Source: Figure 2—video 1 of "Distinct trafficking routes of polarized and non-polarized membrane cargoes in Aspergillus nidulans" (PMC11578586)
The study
The authors make living cells of the filamentous fungus Aspergillus nidulans produce two plasma membrane proteins at the same time, and follow each newly made protein through the cell, in wild-type cells and in cells lacking trafficking factors. The two proteins are UapA, a purine transporter, and SynA, an R-SNARE (a membrane fusion protein).

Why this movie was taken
It is part of the basic description, in a strain without trafficking mutations. UapA-GFP (green) and mCherry-SynA (magenta) are both driven by the alcA promoter, which is off in glucose and on in fructose. Spores germinated overnight in glucose at 25°C, then were moved to fructose; the movie was taken after 3 h of expression. White marks places where both colours are strong in the projection. Single merged panel, with several germlings or young hyphae. Spinning-disc confocal, deconvolved maximum intensity projections of z-stacks. The printed clock runs from 0 to about 7 min 42 s. Scale bar 5 µm.

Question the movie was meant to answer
Where in the cell is each newly made protein found over time, how do the labelled structures move, and to what extent do the two proteins share structures?

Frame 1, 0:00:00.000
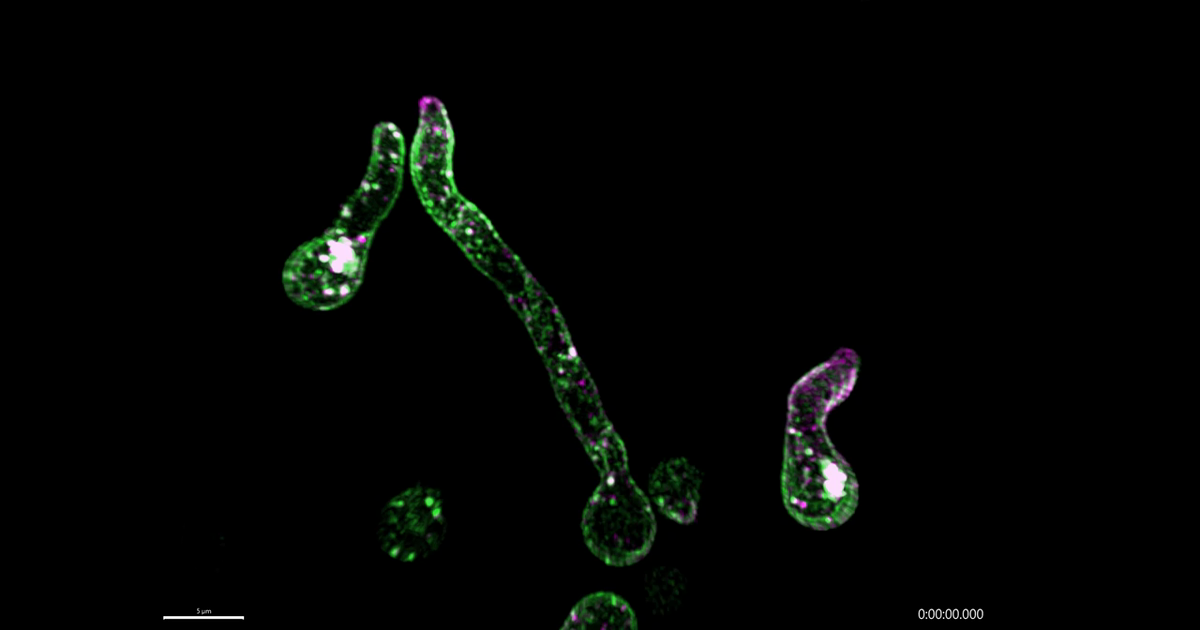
These are *Aspergillus nidulans* germlings, each a swollen conidial body with a germ tube that normally extends at its tip. New membrane proteins enter the ER and leave in COPII carriers. In the conventional route they then pass through the Golgi, and vesicles run along the cytoskeleton to the apex. SynA is known to follow that route and to be kept polarised by endocytosis behind the tip and recycling (PMC5880334). UapA works along the whole cell surface, and earlier work suggests it can reach it without tip-directed Golgi traffic (PMC9021693). Switching on both genes together asks whether the two cargoes share carriers.

After 3 h of expression, both proteins have already reached the surface in some cells. UapA outlines the conidial bodies and tubes, right round the short germling's apex but only weakly at the long hypha's, whereas SynA caps the apex of the longest hypha and of the bent germling, where it also extends along the subapical membrane. The short germling has no clear SynA cap, only double-positive puncta at its apex, so cells differ in polarity or expression. Inside, roughly half the puncta carry both cargoes; most others carry mainly UapA and a minority mainly SynA, although projection can superimpose separate structures. The large double-positive masses in two conidial bodies are probably vacuolar or late endosomal deposits, but aggregates or autofluorescence are possible. One frame cannot show which puncta are outbound and which endocytic.

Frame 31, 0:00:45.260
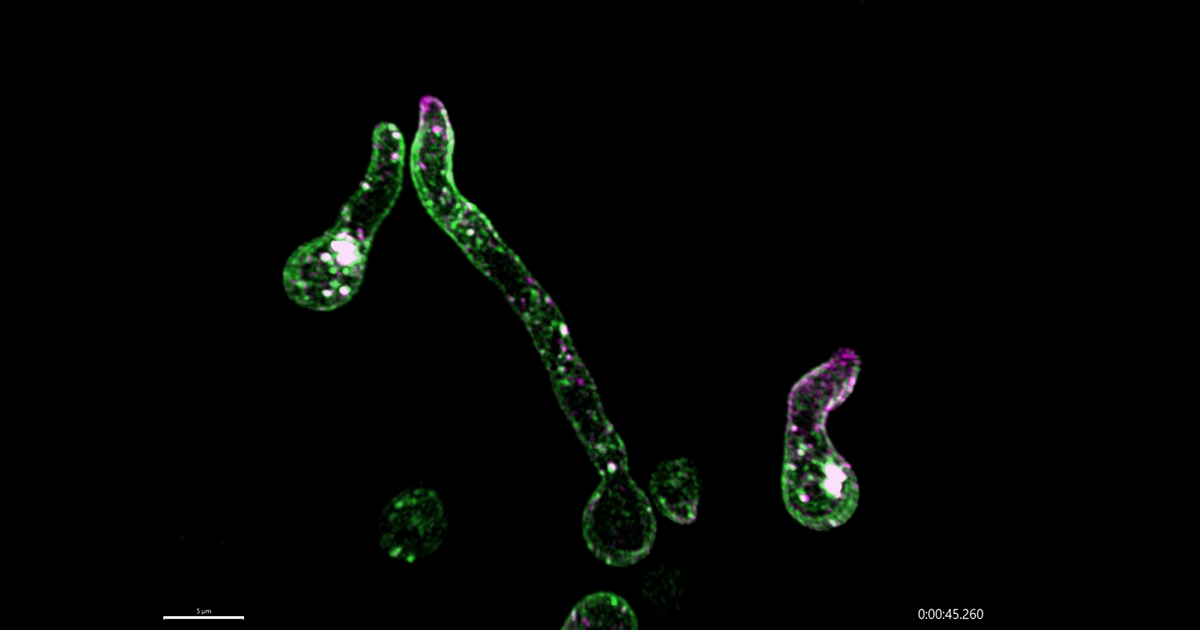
The hypha's cargo-bearing compartments differ in mobility, while the surface distribution holds steady. In the long hypha, a bright compartment carrying both UapA and SynA creeps about 1.5 µm toward the tip in uneven steps, and another at the neck of the conidial body drifts about 0.8 µm the same way. That is far slower than the micrometre-per-second runs known for motor-driven early endosomes in this fungus, so these are more likely late endosomes, small vacuoles or Golgi cisternae.

A SynA-only punctum between them barely moves. Another, at the short germling's neck, only jostles, then weakens and looks divided. Such sluggishness fits Golgi cisternae, but without a marker that is a guess. Many small UapA puncta are also stationary: in the long hypha, more than half of the sites still hold a punctum half a minute later, which would fit ER exit sites, cortical patches or tethered endosomes. The rest change between views, too fast to follow at one view every 9 s.

SynA's apical caps and UapA's lateral outline persist with no measurable tip extension, as expected over 45 s. The conidial masses mostly stay put, consistent with storage or degradative compartments.

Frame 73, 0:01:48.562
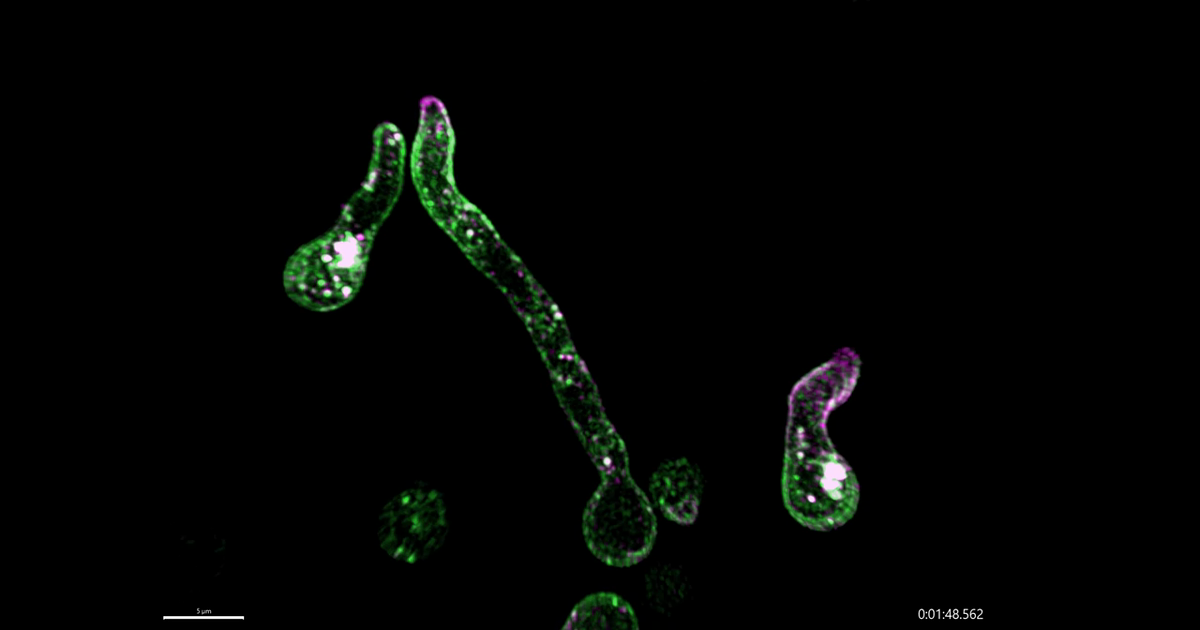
Individual cargo compartments are pausing, moving and fading, while the cell surface stays in steady state. In the long hypha, the bright compartment carrying both proteins stalls for about half a minute, then resumes tipward, about 1.2 µm in all. It ends as two adjoining spots, through either fission or separation of two compartments that had overlapped. The neck compartment shifts less, and a double-positive spot nearer the tip stays put. Such stop-and-go motion suggests intermittent transport or tethering.

The nearly static SynA-only punctum in the mid-hypha fades in place. That would fit a late Golgi cisterna dispersing into carriers, since such cisternae last about 2 min on average in this fungus (PMC5880334), but bleaching or cargo loss is possible. By contrast, the punctum at the short germling's neck is bright and single again, so its earlier weakening was not lasting. In that germ tube, double-positive material transiently forms short, elongated or ring-like bodies, possibly tubular endosomes, small vacuoles or clustered vesicles.

In the bent germling, a thin line carrying both cargoes crosses the neck from wall to wall at about 1:30 to 1:40 and is then gone. That is too brief for a septum, so a membrane tubule or the edge of a large vacuole is likelier.

SynA remains apical and UapA lateral, with no measurable growth.

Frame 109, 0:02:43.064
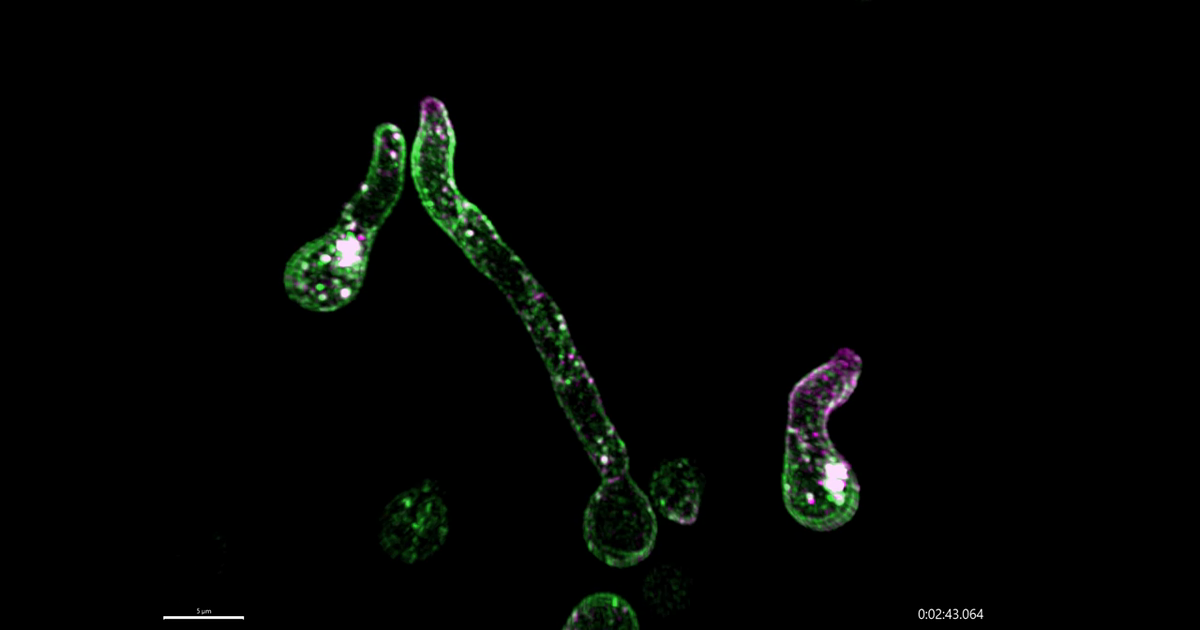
Cargo compartments in the cytoplasm keep moving, but not steadily toward the tip. In the long hypha, the paired compartment carrying UapA and SynA stays close together and slips about 0.7 µm back toward the conidial body, while the neck compartment and the spot nearer the tip hardly move. Its earlier tipward creep was therefore not committed delivery to the apex; tethering, weak bidirectional pulling or cytoplasmic drift fits better.

In the short germling, the elongated double-positive body gives way to rounder spots, and another such spot appears behind the tip and lingers for about half a minute. The SynA-only punctum at its neck persists, which argues against all SynA structures being short-lived. In mid-hypha, a SynA-rich spot present for at least two minutes holds its site, and a UapA-rich punctum about 0.6 µm away is just as still. The two cargoes thus occupy neighbouring, separately anchored structures there.

In the bent germling, a double-positive spot that has come and gone at the neck's edge draws out into a short bar, possibly a cortical endosome or a membrane fold. The long hypha's SynA cap dims by about a tenth, but stays apical; tips do not measurably extend.

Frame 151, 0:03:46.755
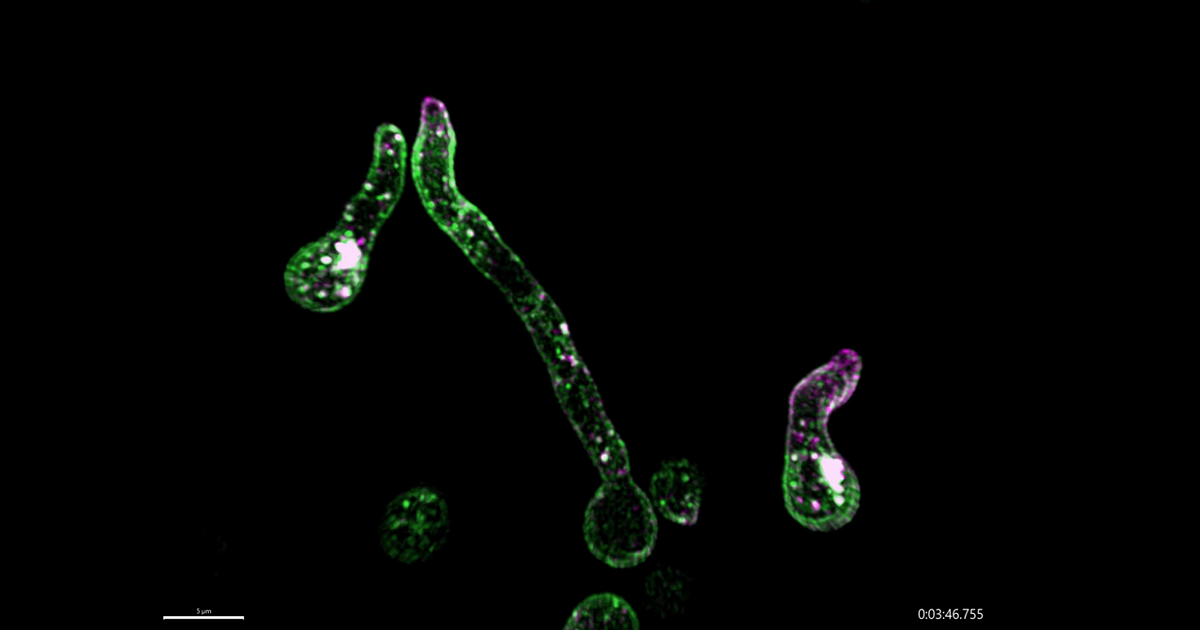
The cytoplasmic compartments rearrange locally while both cargoes keep their surface domains. In the long hypha, the paired UapA- and SynA-bearing spots draw together into one elongated body that then holds position, with a SynA-rich spot briefly beside it. Fusion or docking could produce this, as could overlap in projection; coming back together makes a completed fission less likely. The neck compartment and the double-positive spot nearer the tip stay parked, suggesting tethering.

In the bent germling, the bar at the neck's edge rounds up, a second spot shows briefly at the opposite edge, and by the end separate double-positive and SynA-rich puncta occupy that region instead. This favours a transient endosome or vesicle cluster over the membrane fold I suggested. The short germling's SynA-rich neck punctum still persists, so it is not a short-lived carrier.

The long hypha's SynA cap does not regain its earlier brightness, whereas the bent germling's cap holds; bleaching or slightly reduced delivery could explain the difference. After nearly four minutes without measurable extension, the tips are probably growing slowly or paused, yet SynA remains polarised, consistent with continued endocytic recycling.

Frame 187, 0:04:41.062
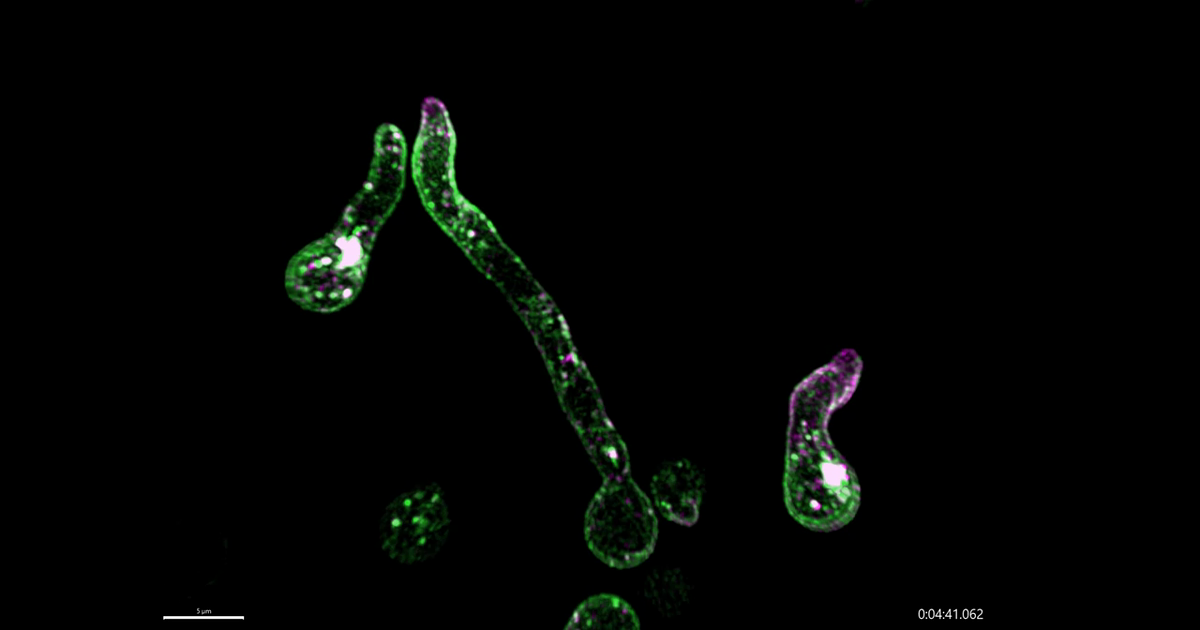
The long hypha's compartments carrying both cargoes now behave differently from one another. The neck compartment, parked until now, creeps about 1 µm tipward, changing shape as UapA- and SynA-rich parts separate and rejoin, then slips back by the same distance within 10 s. It ends inside a dark oval with a faint UapA-positive rim. The oval could be a vacuole with the compartment docked on it, or a nucleus outlined by ER; only a marker would tell. The formerly paired compartment stays in place but dims and stretches along the cortex, through remodelling, cargo loss or a shift in depth. The double-positive spot nearer the tip stays tethered.

The SynA-rich spot in mid-hypha persists, its UapA overlap varying as if the two cargoes occupy neighbouring compartments. At the short germling's neck, the long-lived SynA punctum splits or gains a neighbour, moves slightly tipward and is lost, so it was persistent but not permanent. Both have lasted more than four minutes, about twice the average lifetime of a late Golgi cisterna in this fungus (PMC5880334), so a single maturing cisterna is unlikely; a cluster, a refilled site or an endosome fits better.

SynA stays apical and UapA lateral, without measurable tip extension.

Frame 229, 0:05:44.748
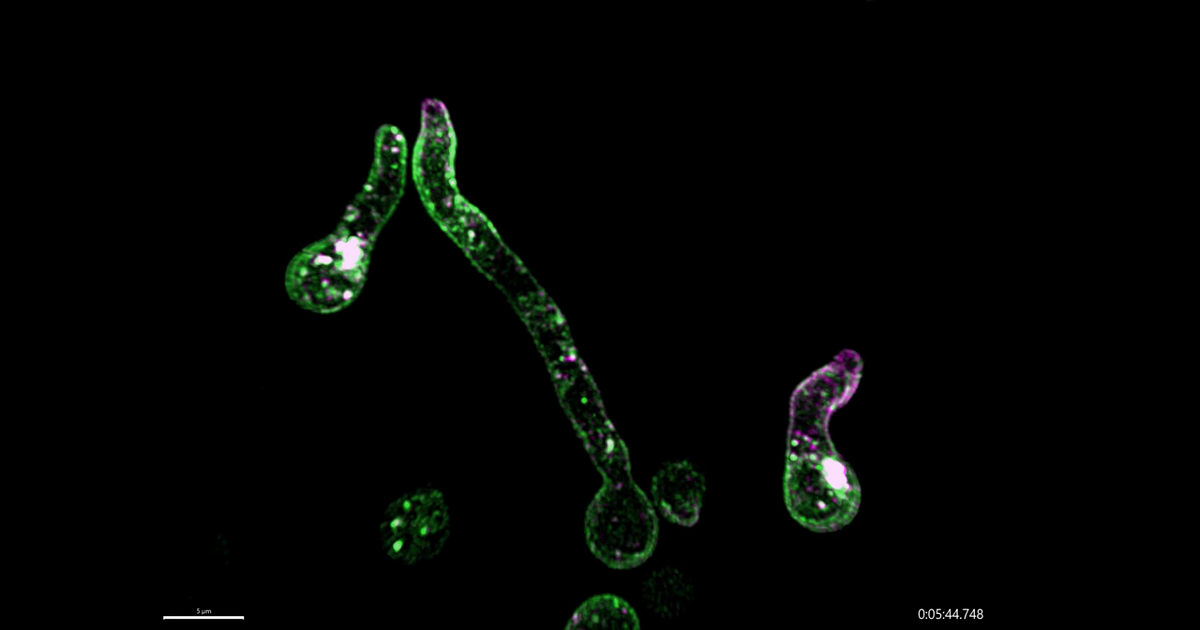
The long hypha's compartments carrying both cargoes keep changing composition and shape without travelling far. The neck compartment becomes SynA-rich first on its tipward side and then on its neck side, before compacting with both cargoes together. It ends about 0.6 µm tipward, elongated and with weaker SynA, so it may have lost SynA, or a SynA-bearing neighbour may have separated from it. The dark oval around it is no longer evident; a small vacuole that moved or remodelled is now somewhat likelier than a nucleus, though a shift in depth is possible.

The formerly paired compartment condenses into a bright double-positive body for about half a minute, shifting some 0.7 µm tipward, then dims again, so its earlier fading was not permanent cargo loss. The SynA-rich spot in mid-hypha breaks into several puncta, some with UapA, then becomes compact again, which fits a local cluster of Golgi cisternae or carriers. A SynA-rich punctum also reappears at the short germling's neck, as if that site is refilled.

Between patch and neck, a UapA-only punctum appears and wanders, about 0.6 µm toward the neck and then 1 µm tipward within 9 s. This shows that the cargoes can occupy separate structures; such motion fits a carrier or endosome better than an ER exit site. SynA remains apical, and no tip measurably extends.

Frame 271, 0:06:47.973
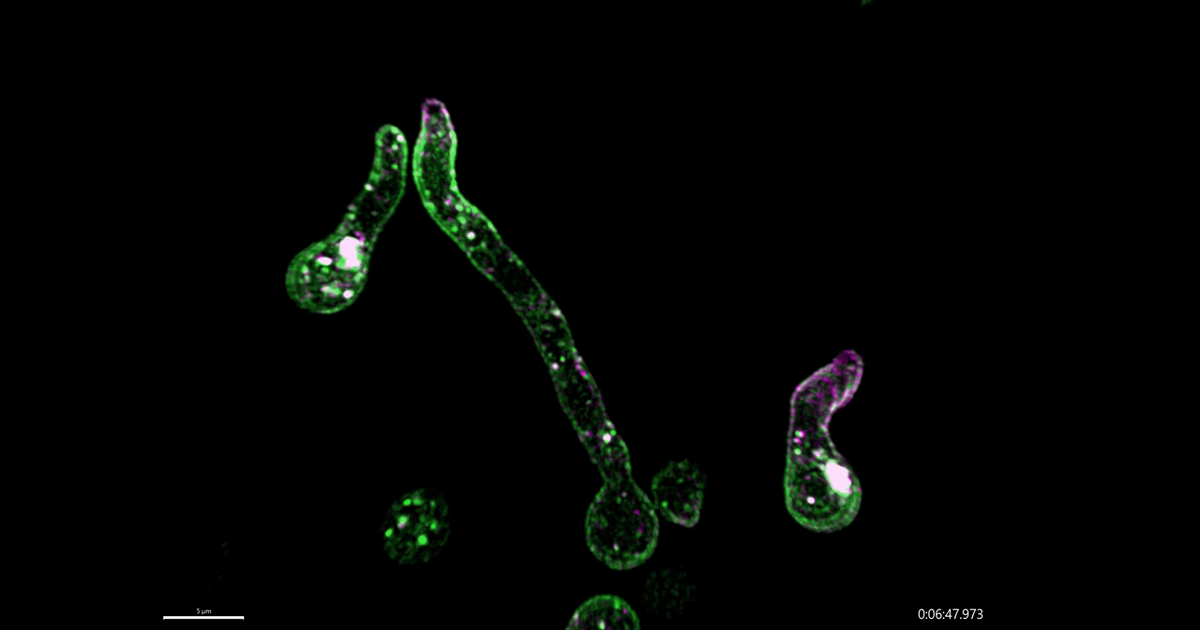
The long hypha's neck compartment exchanges or rearranges cargo rather than permanently losing one. With SynA weakened at first, it gains a SynA-rich side within about 10 s, then alternates between compact and elongated forms and ends round and double-positive, only about 0.4 µm tipward. I suggested it might have lost SynA, but separation and reunion of neighbouring domains or compartments now fits better. Repeated docking and fusion, as in endosomes, could do this, though projection overlap could mimic it. A SynA-rich punctum shows briefly at the neck and is soon gone, possibly a mobile carrier.

The UapA-only punctum moves on to the SynA patch, touches SynA-bearing material there and is no longer distinct at the end; a second UapA spot makes its identity uncertain. At the patch, the long-lived SynA-rich spot loses much of its SynA and a short cortical row of SynA-rich puncta appears beside it, supporting a cluster over a single organelle, while the UapA-rich punctum next to it stays put. The formerly paired compartment varies in SynA content while staying in place, and the double-positive spot nearer the tip remains tethered.

SynA stays apical and UapA lateral, with no measurable tip extension.

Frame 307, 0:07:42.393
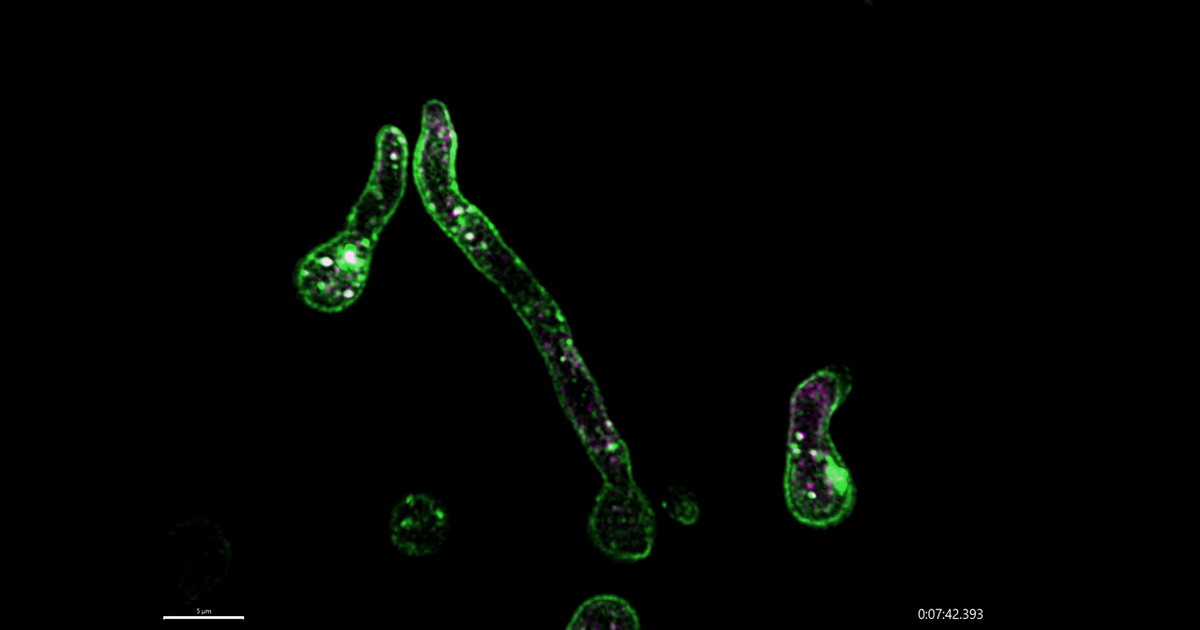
Until the last few seconds, the cargo compartments keep remodelling while the surface domains hold. The long hypha's neck compartment elongates and comes to lie against a smaller double-positive spot at the cortex, one that has kept its place for over three minutes. It then slips about 1 µm back toward the neck within 9 s, leaving that spot behind, its SynA-rich side facing the tip. The two meet and part without evident fusion or fission. The mid-hypha SynA cluster disperses into smaller puncta mixed with UapA spots, consistent with Golgi cisternae or carriers scattering. A SynA-rich punctum near the bent germling's neck lasts no more than about 20 s, so it may be a mobile carrier.

SynA then vanishes from the apical caps and the bent germling's large mass within 9 s. Endocytosis or degradation is unlikely to do this in several cells at once; because cells also look truncated, the final z-stack is probably incomplete, more so for SynA. UapA now sharply outlines the cells, including the long hypha's apex, where it had been a fainter rim all along. The double-positive spot nearer that tip remains, as it has from the start, making chance overlap in depth less likely there. No tip measurably extended over the movie.

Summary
Newly made UapA and SynA leave the ER and are sorted to different parts of the plasma membrane. SynA is known to travel through the Golgi to the tip and be held there by endocytic recycling (PMC5880334). Earlier work suggests UapA can reach the cell surface without that route (PMC9021693). At 0:00, after 3 h of expression, UapA already lined conidial bodies and tubes, strongly along the flanks and weakly at the long hypha's apex. SynA capped the long hypha and the bent germling, spreading subapically in the latter. These domains held until the last seconds, without measurable tip extension.

Inside, compartments crept, paused, reversed and changed composition. In the long hypha, one double-positive compartment moved tipward until 1:48, slipped back by 2:43, and later condensed and dimmed. The neck compartment alternated between mixed and partly separated cargo from 4:05, and by 7:33 had slipped away from a neighbouring cortical spot. A SynA-rich site in mid-hypha lasted from the first minute to about 6:10, then faded and dispersed, while a UapA-rich punctum beside it stayed throughout. SynA's abrupt loss from the caps at 7:42 probably reflects an incomplete z-stack.

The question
The movie answers this partly. Surface location is clearest: SynA is apical, while UapA covers the whole outline and is weakest at the long hypha's apex. Movement is partly resolved: larger compartments make slow, reversible movements, and many small puncta stay put. In the long hypha, nearly half the UapA sites and under a third of the SynA sites still hold a punctum four minutes later. Puncta that move further than this between views, 9 s apart, cannot be tracked. Sharing is substantial but incomplete: roughly half of the internal puncta carry both cargoes, well above what views minutes apart would give by chance, while most others carry mainly UapA and some mainly SynA. Projection and the merged display can inflate overlap. Without organelle markers or the onset of expression, the movie cannot separate outbound carriers from endosomes, or show that the cargoes take different routes.

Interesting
1. The long hypha's neck compartment repeatedly separates and reunites UapA- and SynA-rich parts (4:05 to 7:33). It outlasts the 2 min average of a late Golgi cisterna (PMC5880334), so an endosome or small vacuole that docks and exchanges cargo is likelier. I am moderately sure of the pattern, unsure of the mechanism. Fast single-plane imaging with endosome and Golgi markers, plus photoactivated cargo, would test transfer.

2. SynA stays polarised although no tip extends by more than about 0.15 µm in over seven minutes. Recycling may continue when growth is slow or paused, or SynA may be retained there. The persistence is clear; its cause is not. Photobleaching the cap, with and without blocked endocytosis, and longer imaging of growth would distinguish these.

3. Conidial bodies differ: the short and bent germlings hold large double-positive masses, the long hypha's has none evident. This could reflect vacuolar delivery, expression level or age, or aggregation or autofluorescence. The difference is clear in three cells, too few to generalise. Vacuole dye, untagged controls and vacuolar protease mutants would help.

